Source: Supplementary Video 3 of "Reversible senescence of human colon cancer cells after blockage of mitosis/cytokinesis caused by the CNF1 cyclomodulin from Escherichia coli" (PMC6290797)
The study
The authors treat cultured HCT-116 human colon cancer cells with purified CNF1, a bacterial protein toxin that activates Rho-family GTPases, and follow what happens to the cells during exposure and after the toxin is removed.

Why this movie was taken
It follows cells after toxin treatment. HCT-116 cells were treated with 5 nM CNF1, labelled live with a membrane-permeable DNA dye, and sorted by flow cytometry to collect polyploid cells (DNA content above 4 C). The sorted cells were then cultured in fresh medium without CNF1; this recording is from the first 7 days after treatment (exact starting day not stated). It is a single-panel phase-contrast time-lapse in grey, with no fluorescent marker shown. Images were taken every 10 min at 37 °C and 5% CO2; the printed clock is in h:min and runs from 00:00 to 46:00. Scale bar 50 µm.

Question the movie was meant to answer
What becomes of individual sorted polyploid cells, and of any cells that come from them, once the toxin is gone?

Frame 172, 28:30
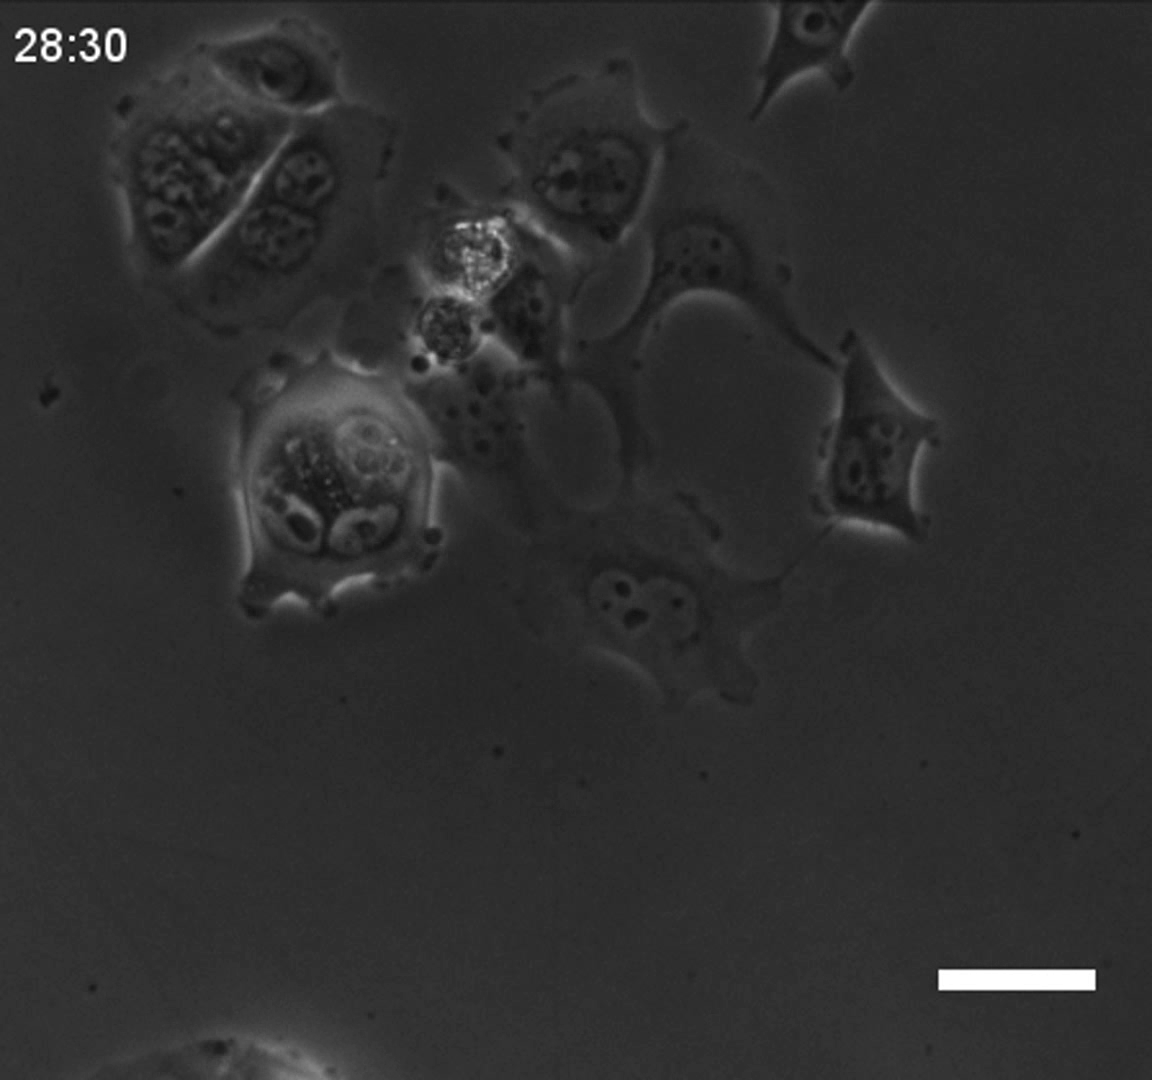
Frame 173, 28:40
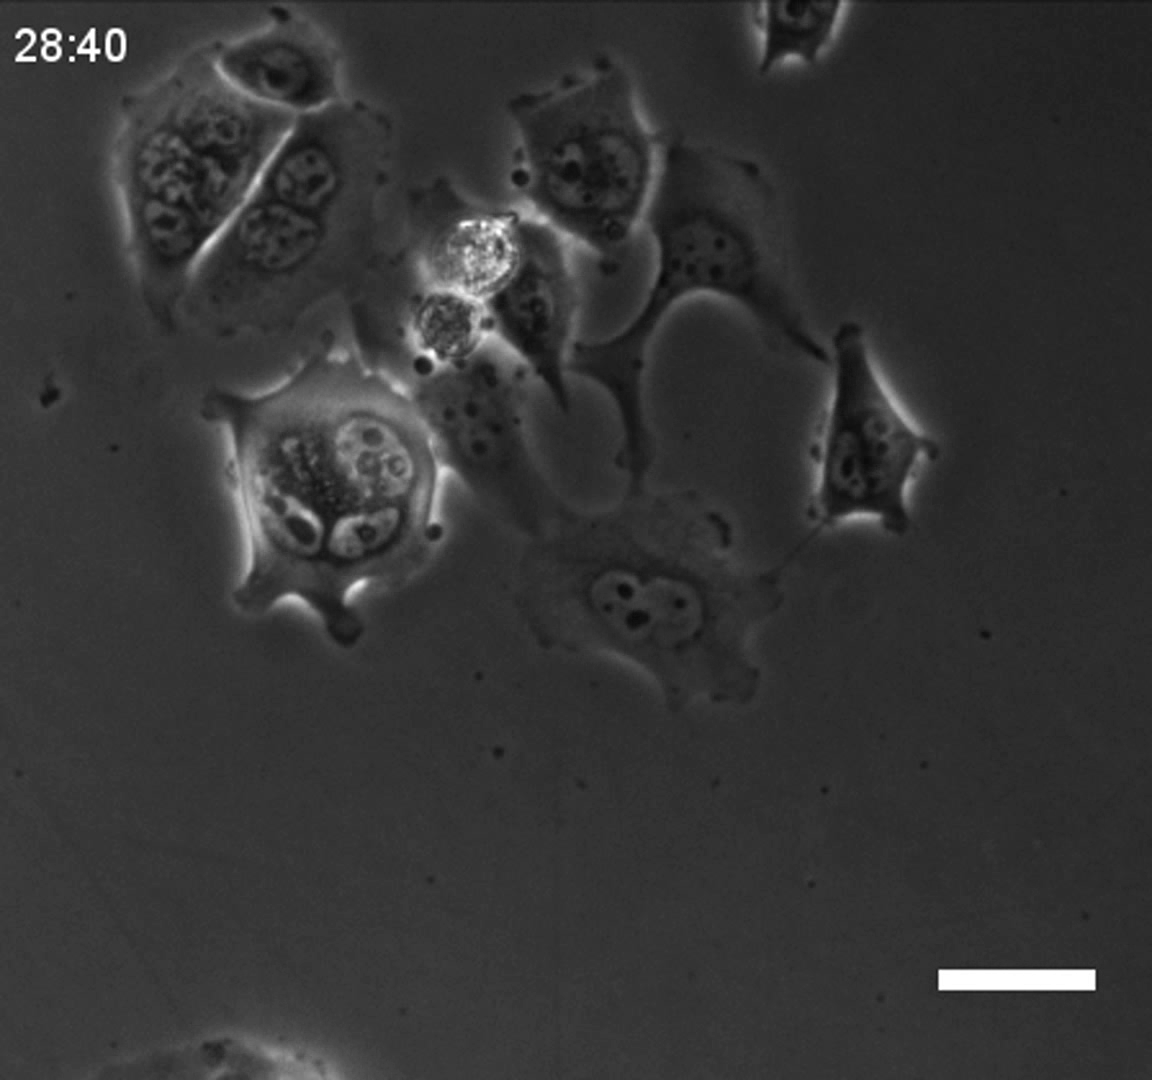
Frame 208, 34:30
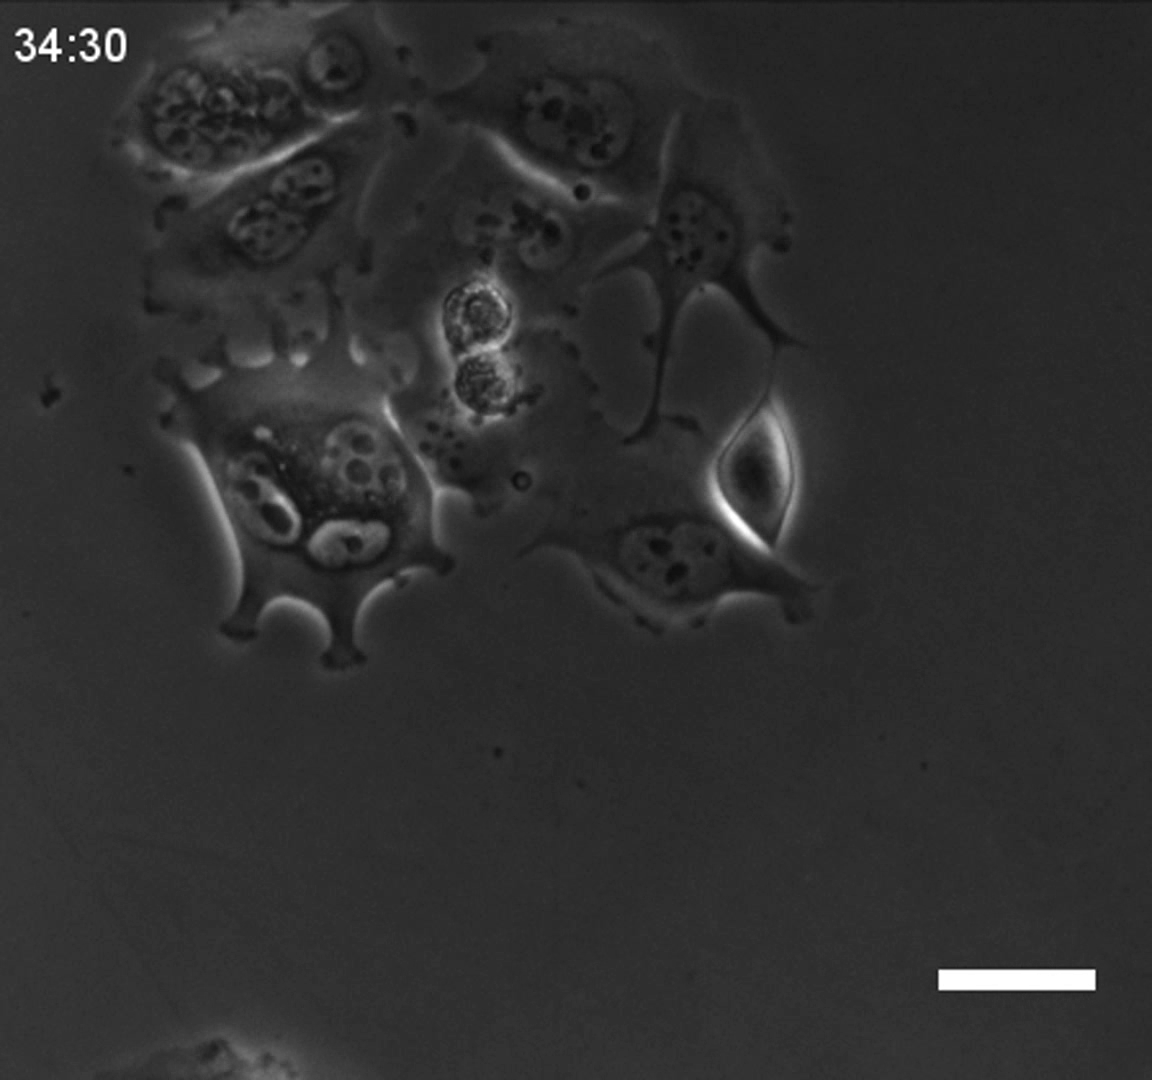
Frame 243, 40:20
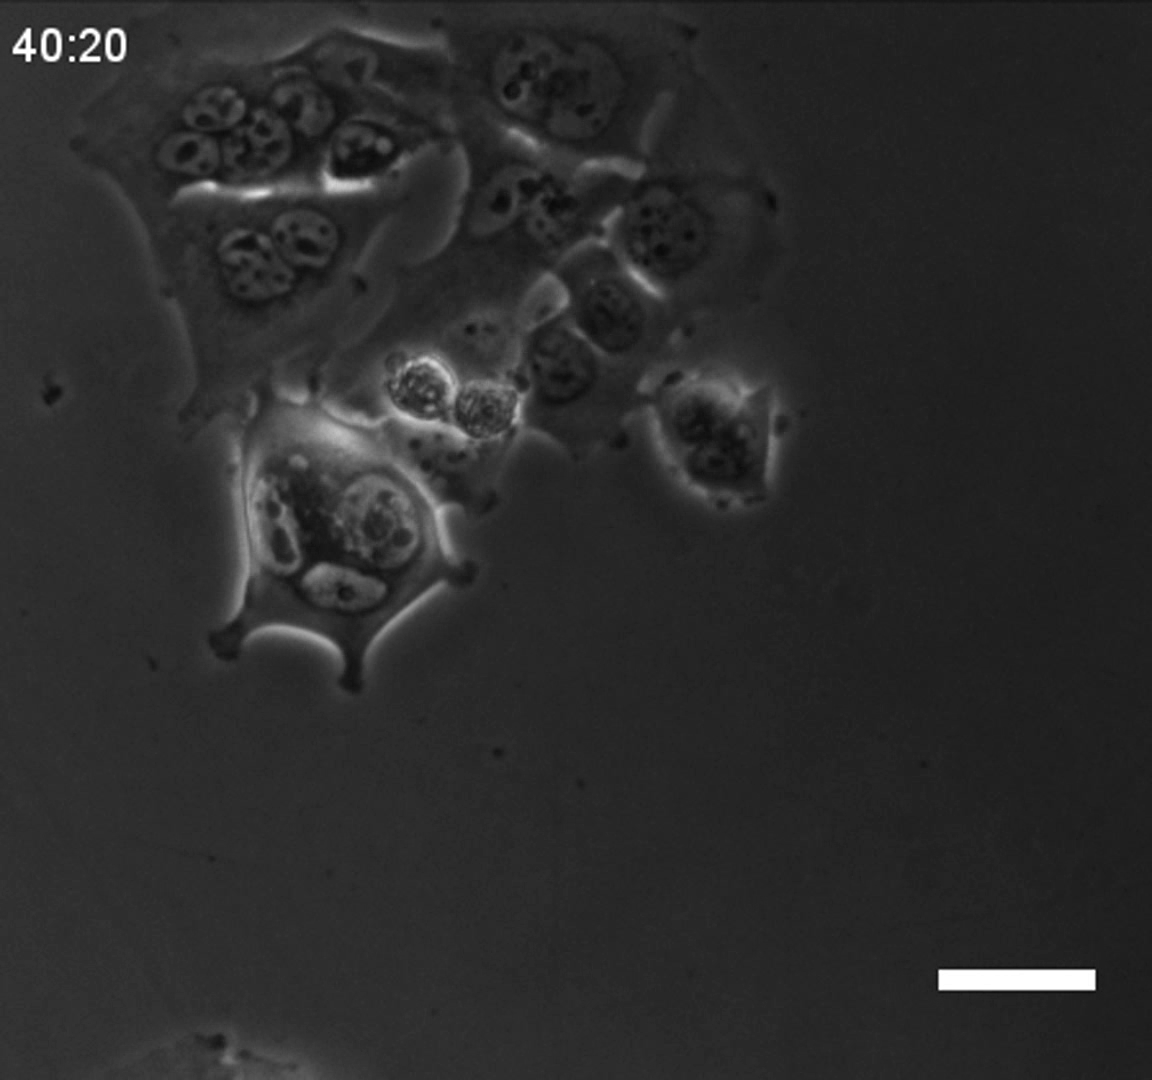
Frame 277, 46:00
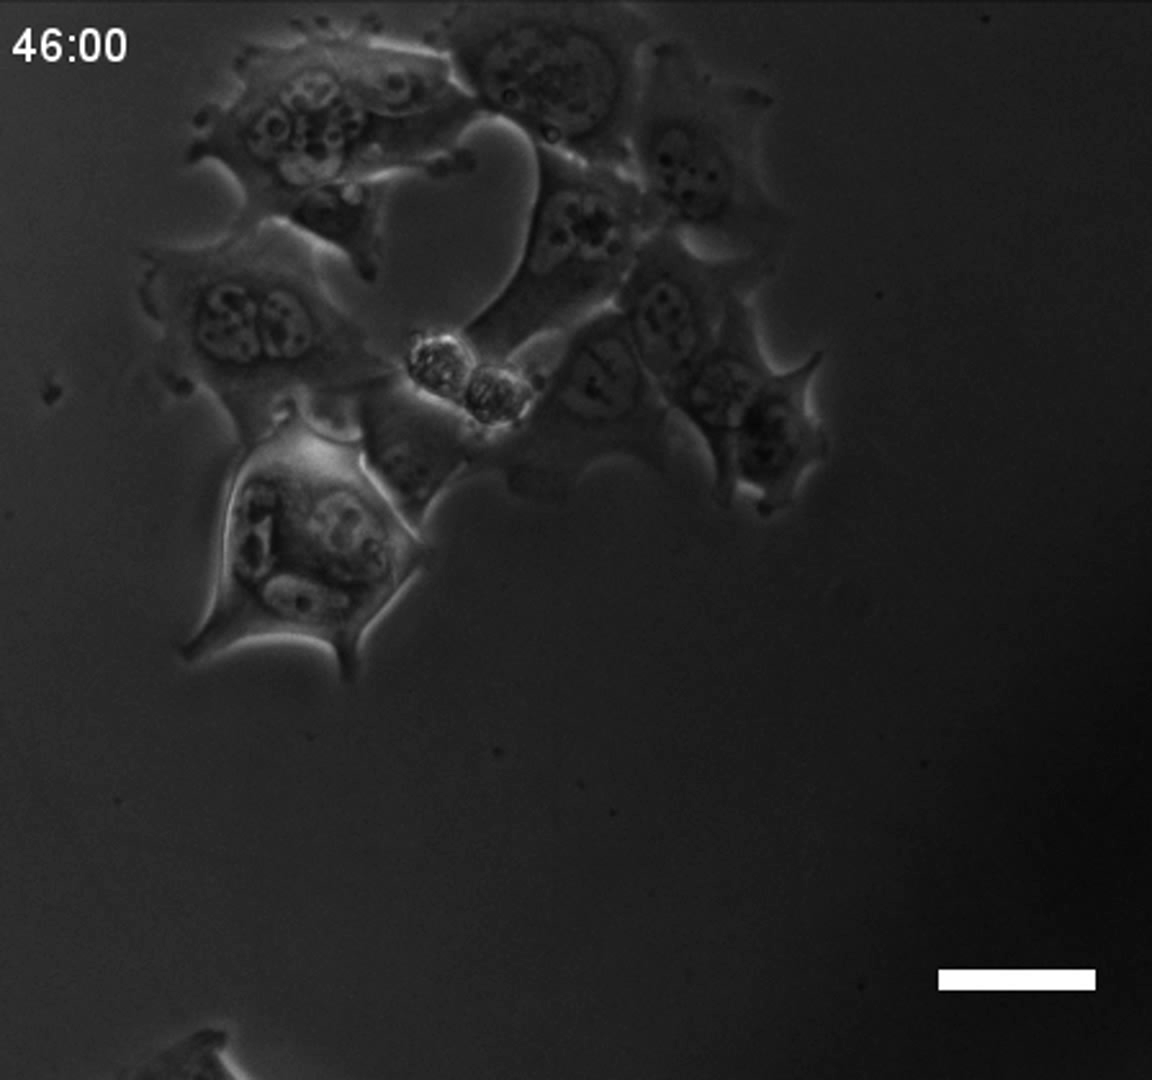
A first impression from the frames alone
A small nucleated cell emerges from within the outline of a multinucleate cell. From 35:20 a curved bright edge encloses one nucleus inside the apparent outline of the crowded-nuclei cell, with a phase-bright droplet nearby. By 40:20-42:00 this has slid to the border as a compact, dark small cell, which later grows a pointed tail. No mitotic rounding or furrow is seen. The simplest reading is a small sibling from the lobed division around 22:40-24:20 that had lain over or under the giant. The alternatives are exit from a cell-in-cell state, or amitotic cellularisation or budding of one nucleus. Budding has been proposed for polyploid giant cancer cells elsewhere but is disputed. This event bears directly on how small cells could arise from polyploid ones.

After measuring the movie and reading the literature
Hidden small cell slides out beside giant cell
In one filmed event, a small cell that seems to come out of a giant many-nucleus cell is probably not a bud but a cell already there and hidden, perhaps the missing daughter of a small neighbour that divided against the giant about 12 hours before; where it came from was not traced directly.

The origin of this small cell could not be traced: between about 23:50 and 33:30 nothing can be followed through a pile of overlapping cells, and there is no membrane marker or z-stack. What follows is one event in one movie.

The observation holds. Inside the outline of the multinucleate cell a round, dark-haloed body is visible by 33:30, carries a bright droplet from 33:40, shows a curved bright edge at about 35:00-35:40, and slides along the border. The droplet moves about 29 µm between 35:20 and 38:00. By 40:00-41:00 it is a compact separate cell, later with a tail. It does not round up or cleave during exit. By eye the host has four large nuclei at 35:20 and four after the cell has left; outlines confirm the four afterwards but failed beforehand.

Going back frame by frame reveals a division the finding missed. The small upper cell splits at 21:30 into two clearly furrowed daughters. An hour later the large neighbour divides and its lobes fold across that pair. When the heap flattens at 25:30-27:30, one of the two daughters is visible as a small mononucleate cell. One is unaccounted for, and one small cell later appears. That bookkeeping makes a hidden, pre-existing cell the best reading, and the missing daughter the best candidate.

Three results weaken the candidate. The pair merges into a single outline at 22:10-22:30, which may be overlap or failed separation. The emerging nucleus (144-194 µm2) is smaller than that of the visible sister (207-252 µm2). A texture test for a hidden layer was mixed: high early, but not raised at 32:30-33:40. A third lobe of the large cell's own division therefore stays a serious rival, and budding is unlikely rather than excluded.

Whether the cell lay over, under or inside the giant is untested. The halo and crescent suit a cell-in-cell vacuole, but overlapping flat cells look alike. Short overlaps of newly divided cells occur elsewhere in this movie and twice in S4; the long concealment was seen only here.

The source paper does not describe it; its figure from this field stops at 20:20. The nearest work shows mitotic entosis in HCT116, and a review reports release of living inner cells in other lines. The use of this case is as a caution: an apparent bud can have an overlooked neighbour as parent. Interest is modest.

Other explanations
Origins (sum to about 1 with the 0.58 above): 1) third lobe of the large cell's own division at 22:40 (first reader's preferred reading): three lobes at f137-139; it would leave the small pair one nucleus short unless that pair re-fused or its second nucleus joined the crowded cell; the smaller nucleus of the emerging cell fits this no worse; 0.25. 2) Amitotic budding or cellularisation of a host nucleus: for - no mitosis at exit, nucleus starts inside the outline; against - bounded body before exit, host count unchanged from f213, an unaccounted daughter; not excluded before f203; 0.12. 3) A cell migrating in from elsewhere, not seen entering: 0.03. 4) Artefact or splice: consecutive frames f195-256 all differ; 0.02. Placement, a separate question: over or under the giant about 0.6, truly enclosed (cell-in-cell with release) about 0.3. For enclosure: dark halo at f202, bright crescent gap at f211-215, one C-shaped host nucleus, and HCT116 known for mitotic entosis. Against: the C shape persists after exit, and overlapping flat cells give similar bright edges.

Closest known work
Nearest: PMC5505699 (passages opened), mitotic entosis: dividing cells or their daughters enter adherent neighbours, shown in HCT116 under basal conditions. Same: cell line, timing around mitosis, hosts often multinucleate. Differs: enclosure proved there with membranes and z-stacks, most inner cells die; here enclosure is unproved and the cell leaves alive. PMC10907354 (passages opened): review citing release of 12-18% of internalised cells in MCF7/MCF10A. PMC11394378 (passages opened): review of amitotic budding (neosis), similar look. PMC8334289 and PMC9142539: search abstracts only. Left as new: only one example in CNF1-recovering HCT-116 of a long-hidden small cell that could be taken for a bud.

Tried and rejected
Texture test for an extra layer, run twice: first control crossed a bright border (ratio 0.62-1.43); repeat with a cleaner hand-set control was mixed and partly against (0.87-0.96 at f196-203). Nuclear-area balance between host before and after: failed, outlines at f213 wrong for 3 of 4 host nuclei and for 3 of 4 neighbour-cell outlines. Area match between the emerging cell and its supposed sister: came out smaller, so against equal sisters. Droplet tracking beyond f245: slipped. Backward tracking f202 to f144: failed in the pile.

